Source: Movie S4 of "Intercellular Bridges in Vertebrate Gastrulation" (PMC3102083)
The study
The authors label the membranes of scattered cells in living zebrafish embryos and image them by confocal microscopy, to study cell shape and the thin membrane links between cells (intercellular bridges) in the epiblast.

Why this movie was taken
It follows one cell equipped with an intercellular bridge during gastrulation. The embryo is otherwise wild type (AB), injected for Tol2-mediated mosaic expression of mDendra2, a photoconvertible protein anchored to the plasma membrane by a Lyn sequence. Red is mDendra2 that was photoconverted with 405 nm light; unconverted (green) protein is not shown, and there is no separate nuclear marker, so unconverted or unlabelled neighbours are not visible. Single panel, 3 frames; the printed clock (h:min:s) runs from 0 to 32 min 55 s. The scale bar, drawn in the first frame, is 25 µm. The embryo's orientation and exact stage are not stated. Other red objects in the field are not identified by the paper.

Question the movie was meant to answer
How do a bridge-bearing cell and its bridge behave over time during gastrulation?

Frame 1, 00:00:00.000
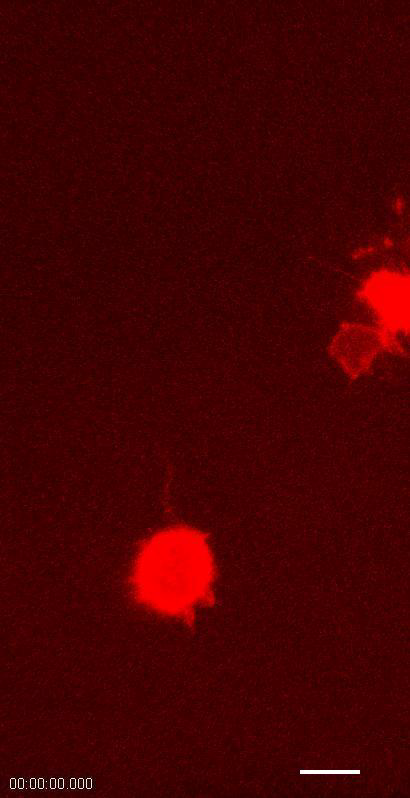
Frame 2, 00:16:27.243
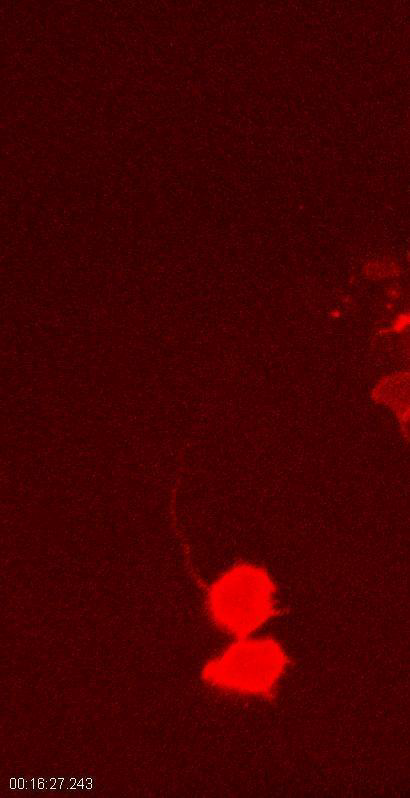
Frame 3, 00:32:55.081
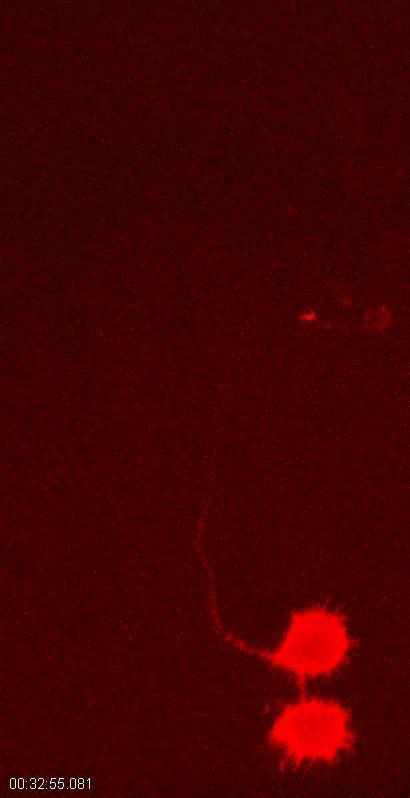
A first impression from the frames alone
The old bridge may be paid out at the cell end, so that it records the cell's path, rather than being stretched evenly. Seen (by-eye estimates): at 16 min the stretch from the thread's outer curve to its base on the cell is about 39 µm. At 33 min the stretch from the outer curve to the sharp bend is about 40 µm, with nearly the same shape and shifted as a unit by about 19 µm. If the 16 min base is moved by that same shift, it lands within a few µm of the 33 min bend. Beyond the bend lies a further segment of roughly 20 µm, about equal to the distance by which the cell outran the curve (35 versus 19 µm) and pointing roughly the same way. Inference: the bend could mark where the cell's attachment used to be, with new membrane tube added between bend and cell, as when a tether is drawn from a cell body. Even stretching would have lengthened the older part too, and a freely hanging taut thread would have straightened. This competes with the notes' ideas of stretching and of neighbours deflecting the thread, although neighbours could hold the older part in place while the cell draws out more. It would explain how a bridge survives gastrulation movements without breaking.

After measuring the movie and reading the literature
Does a cell's thread record its path?
In one zebrafish embryo, a thin membrane thread trailing from a moving cell became longer and more sharply bent beside the cell, but three frames cannot show where the new length was added or whether the bend marks where the cell used to be.

The decisive test, marks along the bridge imaged often in 3D with labelled neighbours, cannot be run on these data. What follows concerns one bridge over one interval.

A recently divided epiblast cell trails a thin bridge towards a partner that is not visible. Between 16 and 33 min its attachment moved 37 µm, and the bridge between its outer curve and the cell grew from 36.6 to 62.1 µm, with a sharp bend near the cell. The first reader proposed that the older part was carried along unchanged while new tube was drawn out at the cell, so the bend marks where the cell used to be.

The lengths fit: curve to bend at 33 min is 34.6 µm. The position fits less well. Moving the old attachment with the curve leaves it 8.6 µm from the bend and 7.4 µm off the thread. A pure shift misses by 3.1 µm rms. Allowing rotation gives a good fit, around 1 µm, which favours a preserved shape, but adding scaling lets very different lengths fit too.

Bend spacing counts against the strict idea. Both frames show bend, opposite bend, bend. Matched in order, all three intervals grew: 11 to 28 µm near the cell, 11 to 16 µm and 9 to 16 µm further out. This suggests lengthening along the thread, larger near the cell. The match is uncertain: bends need not be fixed points of membrane, and a weaker bend about 10 µm from the cell at 33 min is a second candidate for the old near-cell bend.

Other movies give no clear repeat in five. In Movie S2 one strong bend arose far along the thread within 10 min while the lower cell hardly moved, then faded by 34 min; another bend in the same thread persisted for about 24 min. So a bend can form without the cell having been there, but some bends last. In Movie S1 a kink lies at a side branch; the near side first lengthened and then shortened, which neither supports nor excludes pay-out. S3, S5 and S6 did not test it.

The paper says bridges lengthen as daughters separate and neighbours intercalate, but not where length is added (figures). The nearest opened work describes zebrafish axons drawn out by departing cell bodies; tethers fed from a cell reservoir are also known.

Verdict: lengthening and bend are seen in projection. General lengthening is the leading reading at about even odds, a cell-biased mixture stays open, and strict pay-out is disfavoured. The cause of the bend and the role of neighbours are untested.

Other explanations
1. Strict pay-out at the cell, older part unchanged (about 0.12). For: 36.6 versus 34.6 µm; good fit once rotation is allowed. Against: old base predicted 8.6 µm from the bend; pure-shift rms 3.1 µm; outer-to-opposite bend spacing rose from 9.1 to 16.2 µm with non-overlapping 5-95% ranges.
2. Mixed, mostly at the cell end (about 0.25). For: about 17 of 29 µm gain between outer bend and base lies between near-cell bend and cell; the base looks conical at 33 min. Against: relies on the near-cell bend being a material mark and correctly matched.
3. Apparent change from depth tilt in a flat picture or the base sliding round the cell (about 0.08). Not excluded; no depth data. Spread of red protein explains much of the growth in visible total length (24, 66, 79 µm; 3.4 µm/min in the paper), but not the curve-to-base change.
The remaining about 0.05 is unassigned.

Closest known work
Nearest opened: PMC5561127 (passages). Zebrafish olfactory axons extend because the cell body moves away from an attached tip, with initial stretching and then, the authors argue, added membrane and microtubules. Same: a departing cell body lengthens a thin process. Differs: axons; bends as path records not discussed in the passages read.
PMC3102083 (opened, source): bridges lengthen as daughters separate; site of extension not given.
PMC8230032 (opened, passages): neutrophil tethers lengthen by membrane flowing from a cell reservoir; this is the proposed mechanism in another cell type.
PMC13237313 (opened, passages): nanotube review; says both protrusion and cell-dislodgement modes were seen in zebrafish gastrula, citing Korenkova et al. 2025, which I did not open. Concerns formation.
PMC11580022 (abstract only): membrane tension spreads fast or slowly depending on cell type.
Left as new: only the untested idea that a bridge's bend marks a former attachment site.

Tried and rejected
Whole-thread length as growth: rejected, red protein is still spreading. Free sliding of old thread on new: best shift 27.6 µm, rms 1.3 µm, putting the old base beyond the bend, so the match is not unique. Debris as drift reference: identities ambiguous. Bead near the upper cell in S2: bead-to-cell length 163-182 µm with chord 158-183 µm, no test of where length is added. S1 kink as a repeat: kink to cell was 5.5, 14.0, 13.2, 12.3, 8.5 µm and far side 66.4, 59.6, 67.5, 70.3, 70.8 µm (frames 11-15, by-eye endpoints). The first step looks like pay-out on the near side, but the far side shortened by nearly as much, and afterwards the near side shortened while the far side grew. S6: endpoints and scale not comparable, last frame rendered differently.
Corrected on re-check: the S2 bend 44 µm along was already weakly present at 9:40 and is no longer used; the claim that bends do not last was dropped.

